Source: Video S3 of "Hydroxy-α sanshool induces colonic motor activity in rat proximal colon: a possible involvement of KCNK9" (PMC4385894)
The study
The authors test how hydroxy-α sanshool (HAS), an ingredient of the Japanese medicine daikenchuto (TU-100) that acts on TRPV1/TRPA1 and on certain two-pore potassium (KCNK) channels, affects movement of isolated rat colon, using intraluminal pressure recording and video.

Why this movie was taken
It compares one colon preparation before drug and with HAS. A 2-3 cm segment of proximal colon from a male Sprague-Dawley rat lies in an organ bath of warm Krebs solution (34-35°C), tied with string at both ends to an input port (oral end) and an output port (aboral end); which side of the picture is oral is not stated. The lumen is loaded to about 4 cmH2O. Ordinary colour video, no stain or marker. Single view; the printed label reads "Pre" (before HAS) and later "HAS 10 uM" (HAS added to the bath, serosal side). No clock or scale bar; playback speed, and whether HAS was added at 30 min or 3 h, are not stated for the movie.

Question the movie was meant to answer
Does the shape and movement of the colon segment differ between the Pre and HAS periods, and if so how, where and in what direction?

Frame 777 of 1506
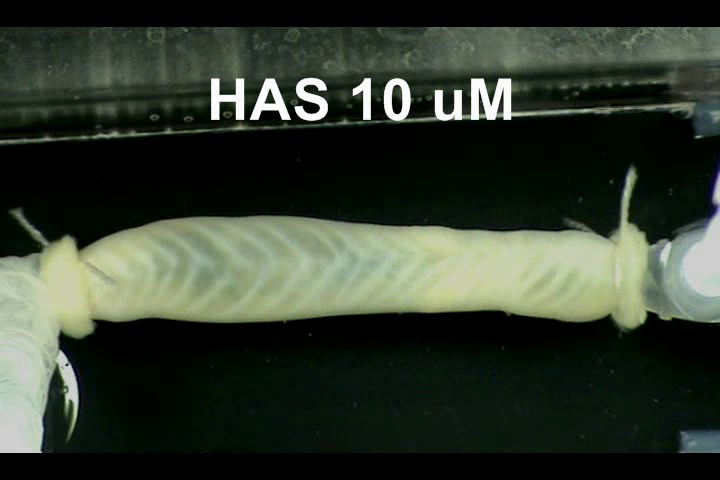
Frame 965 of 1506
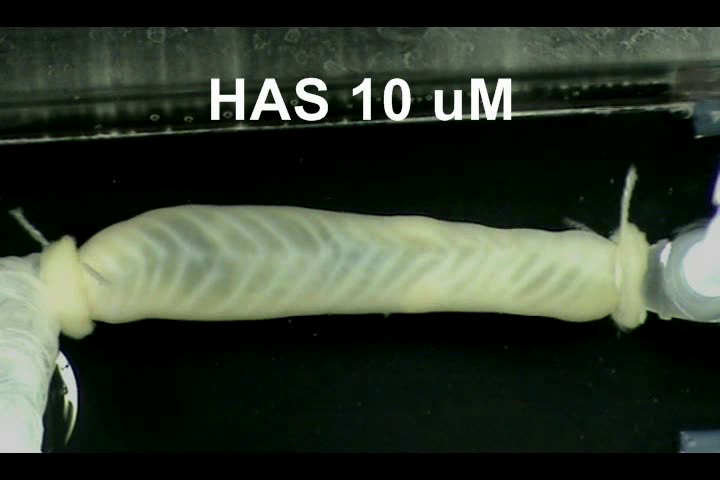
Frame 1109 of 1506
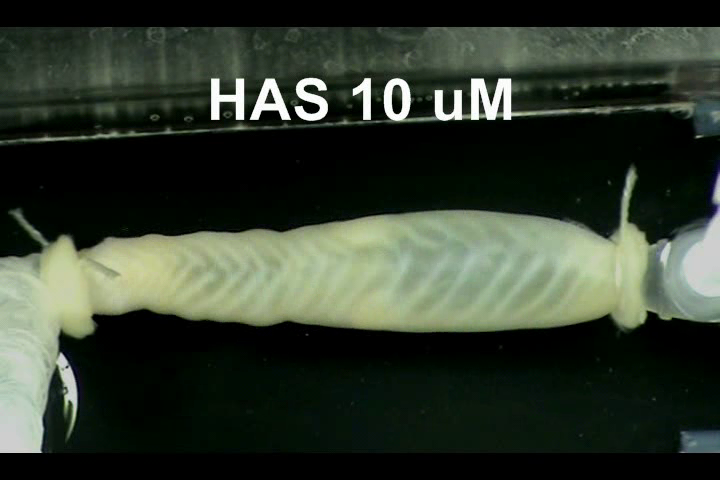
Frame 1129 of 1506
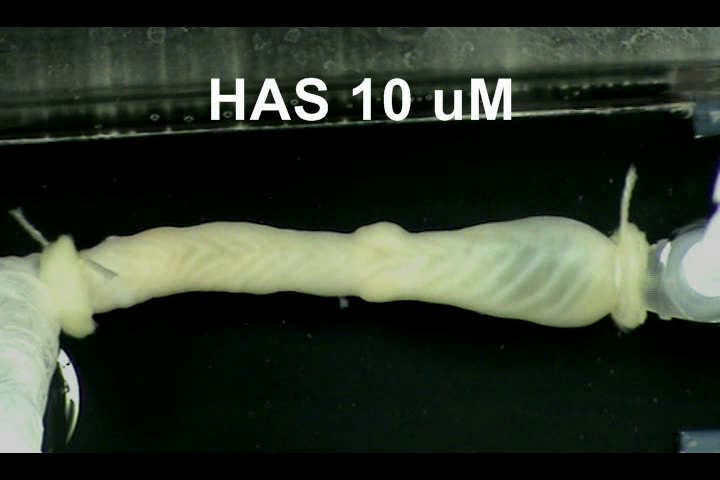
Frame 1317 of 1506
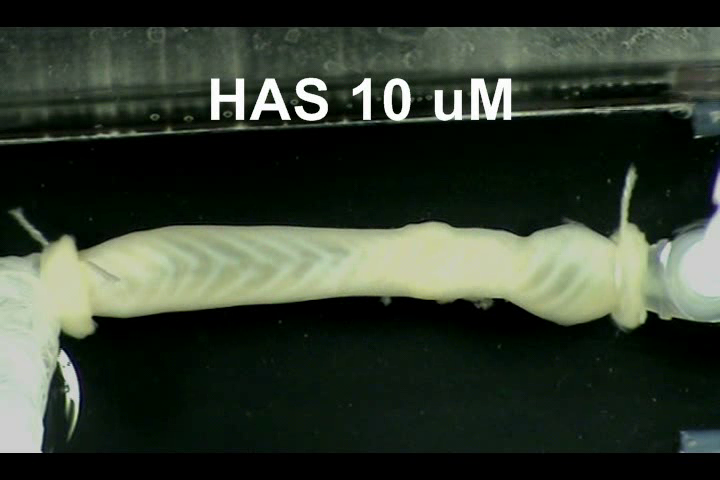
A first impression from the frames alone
The colon seems to change state before the delayed large wave starts. Seen: between about frames 989 and 1032, well before the wave starts near 1090, the pale mid-length patch shifts toward the cannula tie. Folds on the cannula side crowd together, and the long-pale wall beyond the patch turns translucent with spread folds. The 32-frame ripples there weaken, and a faster squeeze about every 20 frames appears beside the patch. The previous notes treat the long pause mainly as slow refilling. Inference: early longitudinal shortening on the starting side together with downstream relaxation could be a preparatory neural state, such as descending inhibition. Passive pulling of the downstream wall by longitudinal muscle is the alternative.

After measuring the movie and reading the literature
Colon shortens and loosens before one big squeeze
In one film of one isolated rat colon, the wall just oral of the middle began to shorten, and the far end to lengthen and widen, about 75-100 frames before the oral wall began to narrow for a large squeezing wave.

First, what is untested. The full sequence was seen in one wave of one preparation; no drug separates nerve from muscle in this phase; S3 has no pressure trace. The cause is therefore inference.

What is seen is solid for that wave. Fig. 1B makes left oral. After the second HAS wave the segment refilled for hundreds of frames with a slow ring ripple (31.5 frames) in the pale aboral wall. Fold tracking shows that at about frames 949-973 the wall just oral of the middle began to shorten while the aboral wall lengthened faster and widened. Oral width turned to narrowing only at ~1048, and the squeeze was abrupt at ~1084-1096. From 988-997 the tissue was tugged lengthwise every ~17 frames, about three times more strongly than in the pause.

Several measurements go against the first report. The most oral segment had not shortened by 1031. The fast rhythm was already weakly present. The slow ripple faded gradually, and in tracked tissue hardly at all. The aboral wall was already lengthening slowly.

Simple pulling would be expected to narrow the aboral wall, yet points there became 15-44% longer and 12-24% wider. That favours a fall in ring tone, but a thinned pressurised wall could also widen. Filling kept its rate: a possible trigger, not a timed switch. Tetrodotoxin abolishes HAS waves, but this phase was not tested alone.

The simpler element, an oralward shift, precedes 3 of 3 waves in S3, about 6 of 6 in drug-free S1 with a short lead read from a plot, and 3 of 5 sweeps in bethanechol S2. Two S2 sweeps lacked it, and one S2 pulse had no wave for ~90 frames. The full sequence was shown in 0 of 5 other movies; three could not be tested.

The source names a relaxation phase before strong contractions, and Fig. 1C plots a pressure ramp with growing oscillation before each spike. It does not describe longitudinal movement in what was read; Figs 2 and 3 were not viewed. Relaxation before rat LDCs is known, as are nerve-dependent longitudinal groups in rabbit and longitudinal-before-circular timing in mouse intestine. What is left is timed longitudinal recruitment in rat proximal colon: a modest extension resting on one wave. Fold tracking with pressure over many waves, with and without nitric oxide synthase block, would decide it.

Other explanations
1. Passive pull of the aboral wall with no active relaxation, ~0.15. For: mirror-image shortening and lengthening between fixed ties; ripple persists. Against: width rises with length. Not excluded: a thinned, pressurised wall may widen.
2. Filling or pressure threshold as the sole cause, ~0.12; likely as a trigger. For: volume climbs ~600-1100; Fig. 1C shows a pressure ramp before spikes. Against: no change of filling rate at ~950; mid-wall narrows.
3. Decay of the aboral contraction left by wave 2, coincident with the next wave, ~0.12. For: the pale zone sits there and was already lengthening slowly. Against: sharp break after ~350 quiet frames, together with oral-middle shortening.
4. Measurement artefact, <0.01: persists in tracked tissue and is visible in frames.

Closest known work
Nearest: PMC3618275 (opened by passages): rat whole-colon LDCs. Same: relaxation precedes the contraction, starting 1/4-1/3 down the colon; L-NNA abolishes LDCs. Differs: width maps; no longitudinal prelude in the passages read. What is left as new: the timed longitudinal shortening and tugging with aboral lengthening, in one wave.
PMC5401895 (opened by passages): rabbit colon; mass peristalsis has groups of phasic longitudinal contractions, absent under tetrodotoxin; single fast ones persist. Differs: rabbit; described as concurrent with radial contraction, no long lead in the passages read.
PMC10703907 (opened by passages): mouse small intestine; longitudinal contraction peaks ahead of circular, aboral circular relaxation suggested.
PMC3997013 (abstract only): rabbit distal colon; distension evokes oral contraction and anal relaxation.
PMC5307310, PMC3909344 (abstracts only): pressure and diameter in rabbit colon.

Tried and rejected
Sudden filling at ~950: slope unchanged. A new fast rhythm: rejected, weakly present before. Clear ripple loss at 989-1032: not found. Oralward shift as unique to the delayed HAS wave: rejected, also in waves without HAS. Pulse as necessary or sufficient for a wave: rejected by S2. S3 frames to seconds: not possible. Pressure lags in S1/S2: first digitisation failed; the second gave pressure peaks offset from the filmed squeeze, so unused. S3 waves 1-2 as clean tests of aboral relaxation: rejected, the previous ring is still leaving. Axial tracking in S4, S6, S7: folds not resolved.

